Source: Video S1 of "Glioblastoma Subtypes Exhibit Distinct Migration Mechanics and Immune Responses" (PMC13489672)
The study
The authors induce high-grade gliomas in newborn FVB mice by injecting plasmids carrying SV40 large T antigen plus either PDGFB (PDGF, meant to model proneural glioblastoma) or NRAS G12V (NRAS, meant to model mesenchymal glioblastoma). They compare the migration, shape and force generation of the tumour cells, and tumour growth and immune response in the mice.

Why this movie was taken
It belongs to the live imaging of tumour cells in their own tumour-bearing brain tissue. Left panel: PDGF; right panel: NRAS. Tumour cells express GFP (green); fluorescent isolectin GS-IB4 labels blood vessels (magenta). Slices are 300 µm thick coronal sections kept alive at 37°C. By the methods, each frame is a maximum projection of a confocal z-stack (typically 10–20 planes, 10 µm apart), registered to correct for drift and tissue relaxation. Frames are 15 min apart; the printed clock runs from 0 to 600 min. Scale bars 100 µm.

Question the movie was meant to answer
How do individual tumour cells move, and what shapes do they take, in each of the two tumour types?

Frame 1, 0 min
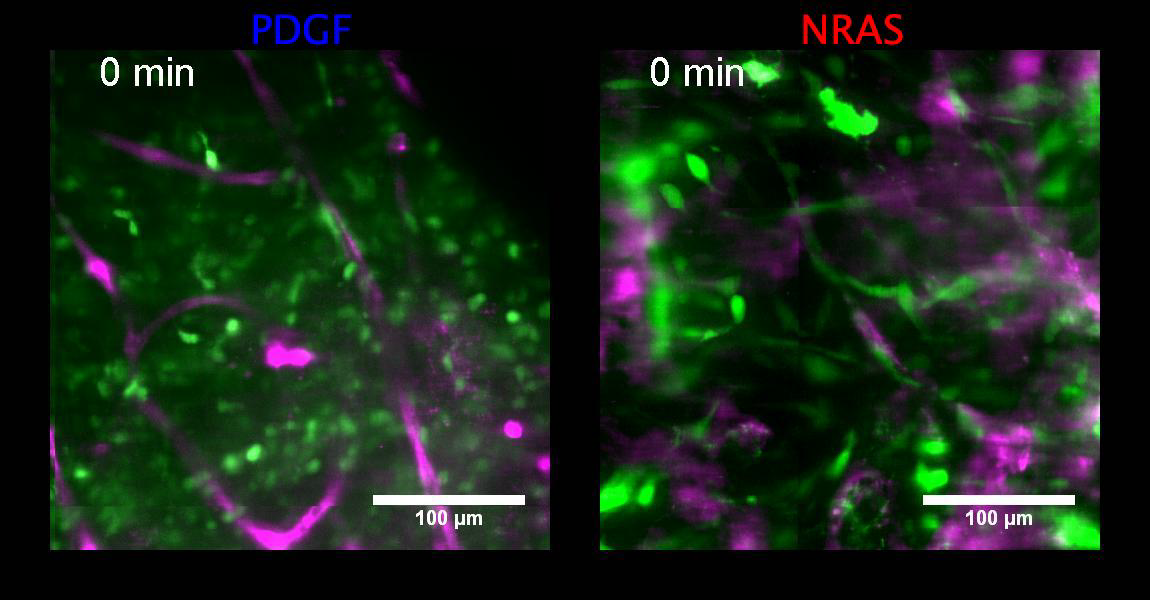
Two mouse gliomas are kept alive as brain slices, so GFP-positive tumour cells still sit among the vessels, glia and matrix through which they must move. Both tumours carry SV40 large T, which disables p53 and Rb; they differ in their second driver. PDGFB drives PDGF-receptor signalling and favours a progenitor-like state, whereas NRAS G12V keeps Ras effector pathways on, which in other cells remodels actin and adhesion. Migrating glioma cells generally extend a leading process, grip with actin and adhesions, then pull the cell body forward by myosin contraction, often along vessels. The movie asks whether the two drivers change this cycle.

At the start, the PDGF tumour holds many small, rounded or oval bodies, roughly 10 µm across, a few with thin processes, scattered between long, smooth, isolectin-labelled vessels and sometimes beside them. The NRAS cells look larger and more varied: plump ovals, spindles, and slender GFP-positive strands reaching 100 µm or more, possibly several cells aligned end to end. Its isolectin signal is patchier, perhaps from abnormal vessels or from microglia and macrophages, which also bind this lectin. Because depth is projected, overlap with a vessel does not prove contact, and motility cannot yet be judged.

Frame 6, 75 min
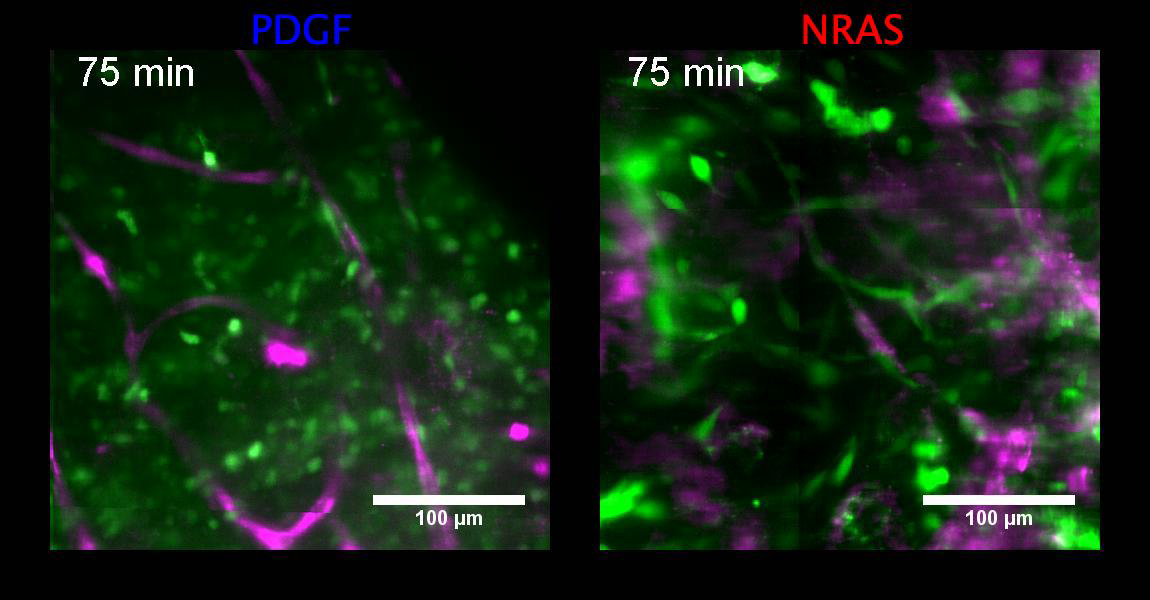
The NRAS cells spend this first 75 min remodelling their bodies more than travelling. The ragged bright tumour body near the upper vessels, one cell or a tight group, stretches at both ends, mostly by 30 min: one end advances about 10 µm and then rounds up, while the opposite arm pushes out about 6 µm. Protrusion both ways at once gains no ground; two adjoining cells shifting apart would look the same. Lower down, a cell beside lectin-positive material sharpens into a wedge with one tapered process as nearby fine branches fade, suggesting that it is becoming polarised; by 75 min its widest part has begun to shift toward that process. Near the edge of the field, a narrow body beside a large one gives way between 45 and 75 min to a dimmer oval just below it, while the large one puts out a blunt prong. The two stay distinct, and a change in depth could explain the dimming.

Most PDGF cells hold position beside stable vessels. The cell on the upper vessel loses much of its thin process without moving its body, probably retraction, so probing need not lead to migration. A round lectin-positive body, possibly a macrophage, only jostles back and forth.

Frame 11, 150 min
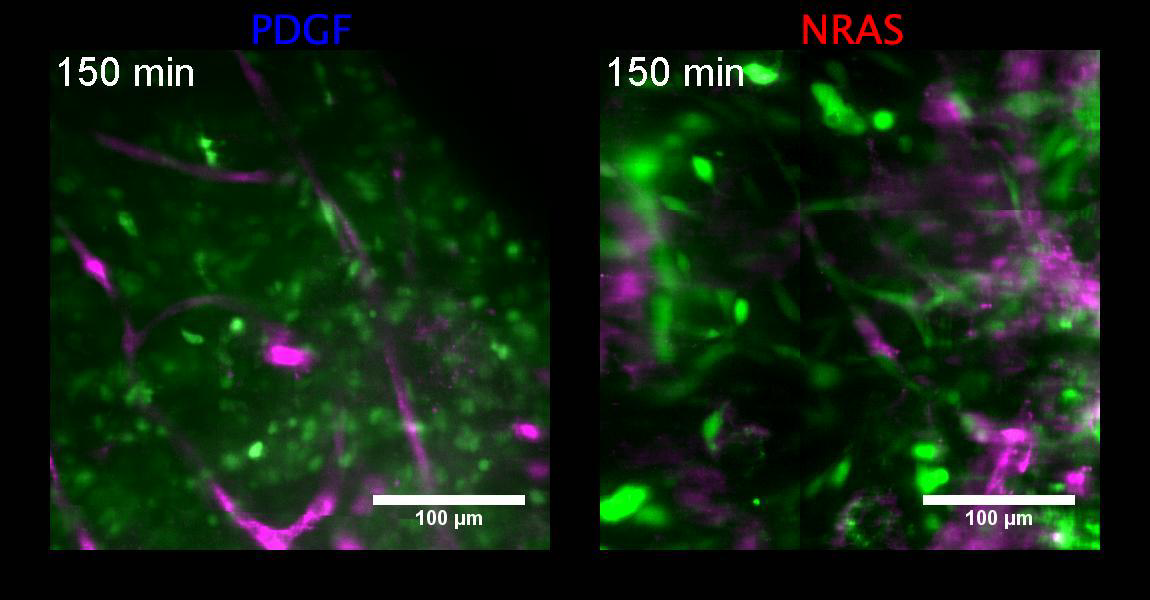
One cell in each tumour now shifts its contents along a process, while most others only change shape. The NRAS wedge-shaped cell moves its body about 9 µm into its tapered process by 105 min and swells into an oval. A thin process still points ahead at 150 min, and a neck links the rear to a small GFP-positive spot. This fits a body pulled toward a gripped leading process, although the cell also brightens, so tilt or depth may contribute. The curved body near the upper vessels narrows between its rounded end and its thicker arm and has parted by 150 min. The round part hardly moves while the arm shortens into a plump oval with a darker round core. This favours two adjoining cells losing contact; late division is possible, but no mitosis was seen.

In the PDGF tumour, the cell on the upper vessel loses about a third of the GFP in its body while a second swelling grows about 10 µm away along the line of its faded process; their summed signal changes little, which fits transfer within one cell. A GFP-positive cell on the long vessel shortens to about 14 µm. The round lectin-positive body swings 8–14 µm between most frames with little net gain, so it may be only loosely attached. Most neighbours stay put; dimming may mean leaving the imaged depth.

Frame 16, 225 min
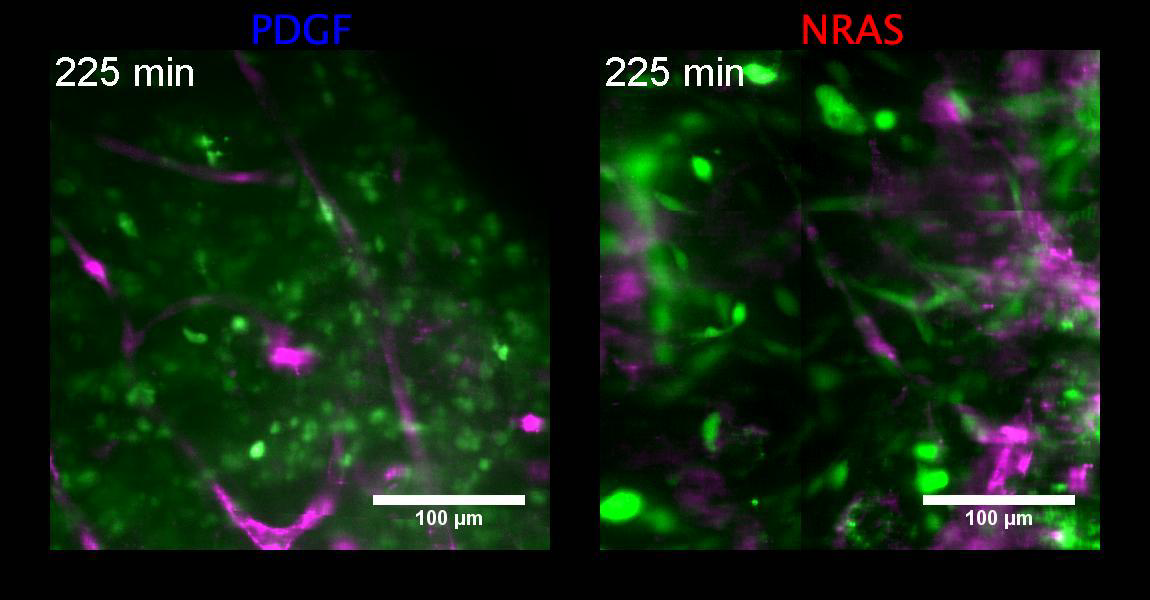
The NRAS tumour cells keep reshaping in place, mostly by pulling inward. The plump oval left near the upper vessels becomes rounder and keeps its darker core, possibly a vacuole, an unlabelled nucleus or a gap between overlapping cells; its former partner stays put, and they do not rejoin. The large cell at the edge of the field gradually shortens into a smoother oval, as if cortical tension outweighs protrusion. The former wedge cell advances no further: it reaches about 24 µm long at 180 min as its body broadens down to the spot at its rear, then its leading tip draws back while that rear end stays tethered. Its first move has therefore not become a second one.

In the PDGF tumour, most bodies still hold position. The cell on the upper vessel is now two swellings with small branches and a separate speck, and it dims: retraction is likely, early fragmentation possible. The round lectin-positive cell shifts about 6 µm by 180 min and drifts about 5 µm more by 225 min while its outline keeps changing. Others appear beside the lower end of the long vessel. This supports patrolling macrophages or microglia, though lectin alone cannot identify them.

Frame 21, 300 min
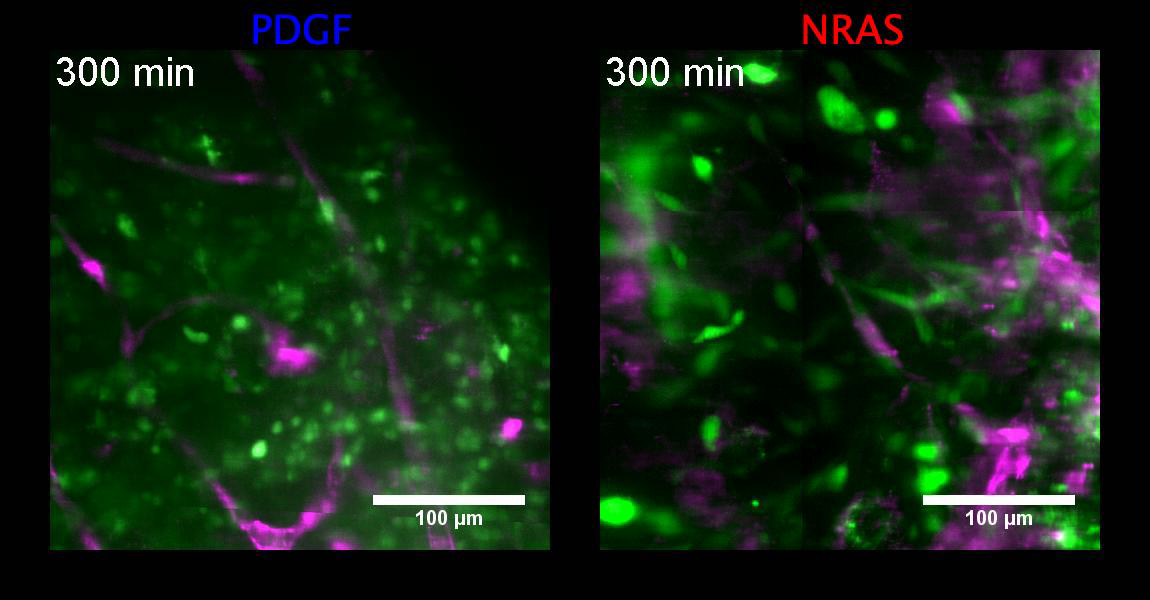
A second NRAS tumour cell now appears to move its contents along its own process, farther than the former wedge cell did. The cell with a rounded end and a single process still has its brightest GFP in that end at 240 min; the process has carried a small swelling since the start. From about 255 min the end shrinks while the process thickens and that swelling grows, and by 300 min the main mass lies about 20 µm along it, with a thin tail behind. This fits a gripped leading process followed by myosin-driven movement of nucleus and cytoplasm. The nucleus is unlabelled and the tail has not released, and a separate neighbour brightening as this cell fades is a less likely alternative. The upper plump oval keeps its dark core, so a lasting vacuole or an unlabelled nucleus both remain possible.

In the PDGF tumour, most GFP-positive cells still stay put. The cell on the upper vessel loses its separate speck and again looks like one connected, cross-like branched form, which weakens the fragmentation reading. The lectin-positive, probably myeloid, cell travels about 13 µm toward the long vessel, stretching by 285 min and then shortening: faster than its tumour neighbours.

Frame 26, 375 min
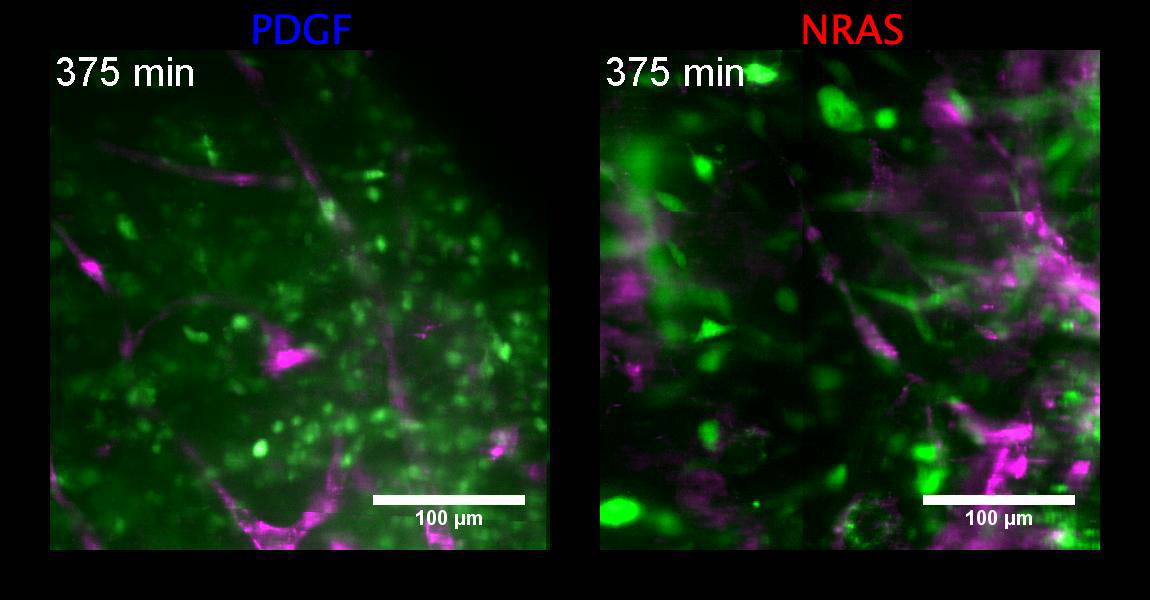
The NRAS cell that shifted its contents along its process now seems to complete a single step by freeing its rear. Its tail is still extended at 315 min, drops from view at 330 min, when the imaged depth slips across this tumour, and returns thinner at 345 min. By 360–375 min only a short pointed corner remains on a compact triangular body where the main swelling already lay. This strengthens the migration reading: probably rear adhesions gave way and myosin drew in the tail. The cell then stalls, its body staying put through 375 min, so the move has not become sustained travel. A smaller NRAS cell above it shows a short side spike from 330 min on a stationary body; it appears with the depth slip, so it may have been revealed rather than newly grown.

In the PDGF tumour, most bodies still hold position. The probably myeloid cell spreads out: its brightest lectin-positive part shifts about 20 µm by 330 min, leaving a dimmer lectin-positive zone centred on a GFP-positive body that lay there before it came. It may be spreading over or around that tumour cell, which does not move; projected overlap cannot establish engulfment.

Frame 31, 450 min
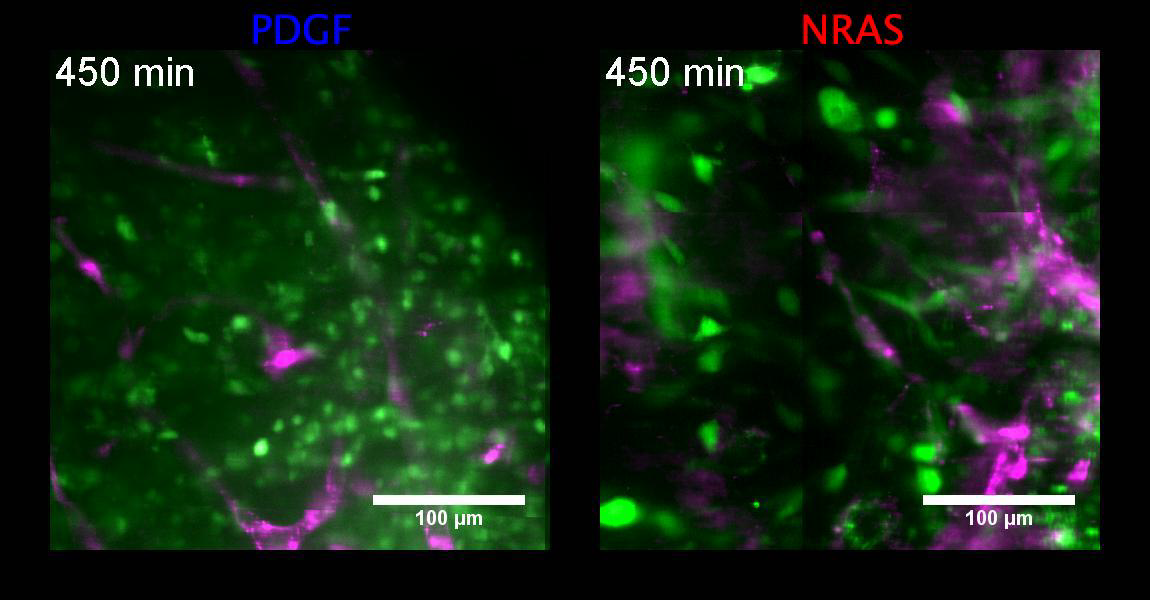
The myeloid-like, lectin-positive cell in the PDGF tumour now ends its spread phase and gathers itself up. Until 390 min it still has a bright part beside a dim zone overlapping GFP. By 405 min the bright part has lengthened into a bar about 20 µm long while the dim zone has lost about half its lectin signal; the bar then stays in place, slightly shorter by 450 min as the zone partly returns. Probably it withdrew and then re-spread its edge, though depth may contribute. The GFP-positive body under it was not carried along, so engulfment gains no support. Tumour cells around it, including the branched cell on the upper vessel, hold position. More compact GFP-positive bodies come into view around the lower long vessel as its lectin signal stays weak, probably because this part of the slice is settling.

The NRAS cell that took one step remains stalled: its pointed corner lengthens around 390 min and is shorter by 450 min, without the body following. The small cell above it keeps its short side process. Near the lower lectin-rich patch, the lower of two adjoining NRAS bodies rounds up from 390 min, so they look more clearly separate, and a fine process above them fades. Retraction is likely, but the depth change that began at 330 min could contribute.

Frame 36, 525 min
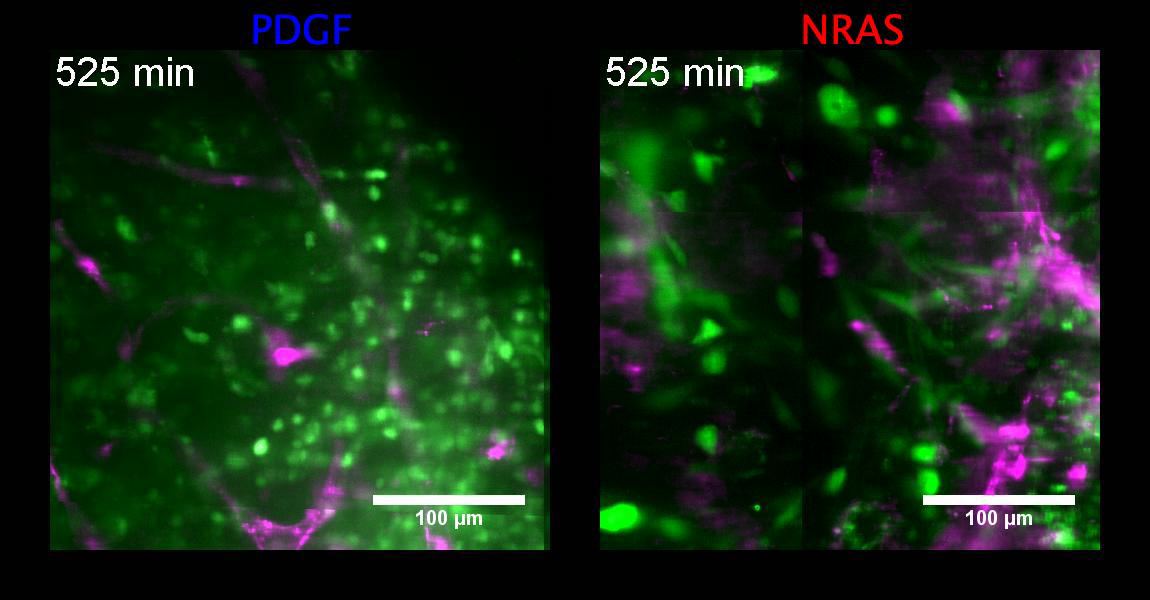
Both tumours now show cell-shape cycling more than travel. In the NRAS tumour, the small cell just below the stalled one loses its wedge shape and rounds toward an oval without moving, as if cortical tension outweighs protrusion. Higher up, one body thickens its short side process and its slim neighbour broadens into an angular form by 480 min, so inward rounding and probing run side by side in different cells. The cell that took one step stays stalled. The upper plump oval still holds its dark core.

The lectin-positive strand through the NRAS tumour separates into two pieces: its thin link is drawn in by 495 min, and the brightest part shifts from the lower toward the upper end of the lower piece. Myeloid cells contracting along a vessel, or a vessel segment narrowing, could explain this.

In the PDGF tumour, the myeloid-like cell alternates in place between compact forms about 11 µm long and bars about 21 µm long, and its pale zone over the GFP-positive body persists; engulfment remains unproven. The tumour cells around it hold position, but many more compact GFP-positive bodies are now visible beside the lower long vessel. They sharpen in place, so a changing depth explains them better than arrival or division.

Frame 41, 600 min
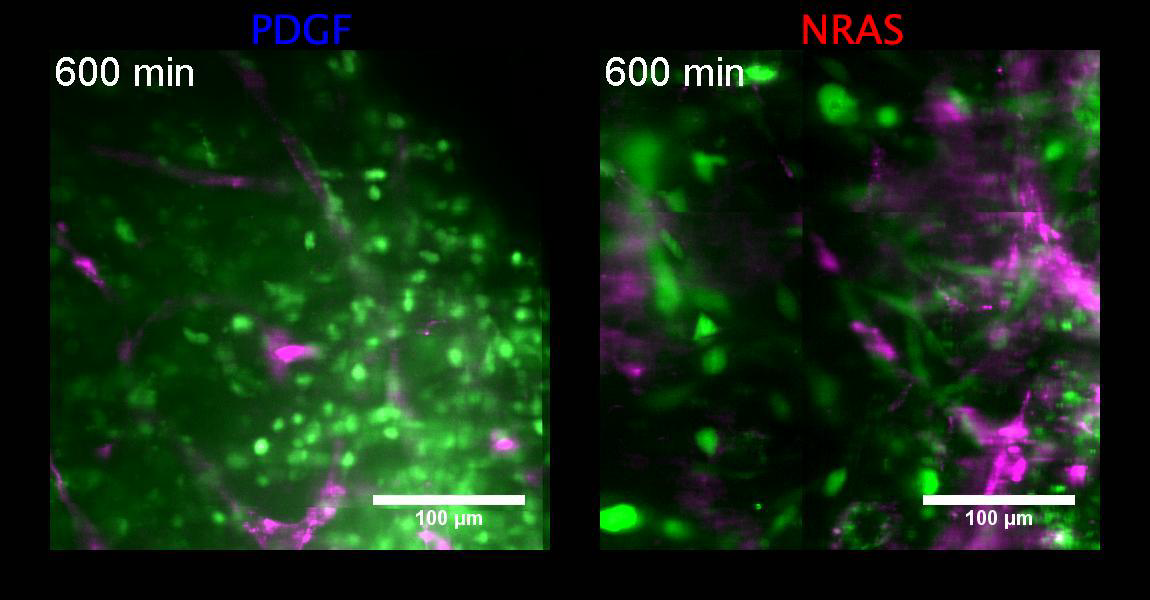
One NRAS tumour cell is probably lost here: of the two adjoining bodies beside the lower lectin-rich patch, the upper one is bright at 525 min but by 540 min only faint specks remain, while its partner holds position and brightness. Such abrupt loss would fit membrane rupture releasing cytosolic GFP. Rapid exit from the imaged depth remains possible, and no engulfing cell is evident. The triangular NRAS cell draws in its pointed corner without travelling. On the lectin-positive strand, the brightest part shifts back down by 555 min as the upper tip dims in place, favouring a motile cell redistributing its mass over lasting vessel narrowing.

In the PDGF tumour, the myeloid-like cell spreads at 540 min and ends as a compact oval, only about 5 µm away. A GFP-positive body on the long vessel dims and becomes more drawn out along it after 540 min, possibly elongating on the wall. Compact GFP-positive bodies continue to come into view beside the lower vessel, most simply through slice settling. Most tumour cells stay put, so over 600 min both fields show mainly reshaping: two NRAS cells and one PDGF cell shifted their contents along a process, and none kept going.

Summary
Glioma cells move through brain tissue by extending a process, gripping, and pulling the body and rear forward. Here most cells complete only parts of that cycle. In the NRAS tumour, a ragged upper body stretches at both ends and separates into two by 150 min, probably adjoining cells losing contact. A wedge-shaped cell moves its body about 9 µm into its process by 105 min, then stops and rounds. Another shifts its contents about 20 µm along its process between 240 and 300 min, withdraws its rear by about 375 min, then stalls. One body abruptly vanishes at 540 min, probably lost or out of depth. In the PDGF tumour, small cells mostly hold position, while the cell on the upper vessel retracts its process, moves part of its contents about 10 µm along the same line by 150 min, and then fades. Probably myeloid, lectin-positive cells change shape repeatedly in both. From about 400 min, many more compact PDGF cells become visible beside the lower long vessel, whose own lectin signal has faded; slice settling or changed depth could reveal them, so this is not evidence of proliferation or arrival.

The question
The movie answers this partly. Shapes are clearer: PDGF cells are mostly small and rounded or oval (typically about 9 µm), a few branched, whereas NRAS cells are larger (about 15 µm) and range from ovals to spindles, wedges and triangles (0, 150, 300 and 600 min). Movement is less clear. NRAS cells mainly reshape in place, with one short advance (60–105 min) and one apparent saltatory step (240–375 min), each followed by stalling; PDGF cells that can be followed mostly stay put, with one partial transfer of contents (75–150 min). Bodies that could be followed drift a median of less than 1 µm per hour in both fields, close to what depth changes alone could produce. One field per tumour, dense cells, flattened depth, a depth slip in the NRAS tumour at 330 min and cells changing in visibility prevent fair speed comparisons. The movie cannot attribute these differences to the driver or establish which tumour migrates faster.

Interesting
First, slender GFP-positive strands in the NRAS tumour fade between 0 and 300 min, while a lectin-positive strand becomes clearer along part of the same course. Tumour cells may have lined a vessel and withdrawn, but a change in depth is equally possible; confidence is low. Unprojected stacks with endothelial and basement-membrane staining would test this.

Second, the PDGF tumour's myeloid-like cell moves about 13 µm, then spreads over a GFP-positive body that was already there, and contracts and re-spreads beside it for nearly five hours while that body stays in place. This suggests surveillance or tumour-cell contact. I am confident in the motion, but not in its identity or purpose. GS-IB4 is used to mark microglia in living slices (PMC7450173), yet it also marks vessels. A microglial or macrophage reporter, with three-dimensional imaging of membranes, would test both.

Third, the NRAS cells' stalls after a single advance suggest that completing one step does not ensure persistent polarity. I am moderately confident in the steps, but their mechanism is a guess. Nuclear, actin and myosin reporters, plus myosin or Rho-kinase inhibition, could show whether contraction drives the step and whether lost front adhesion causes the stall.

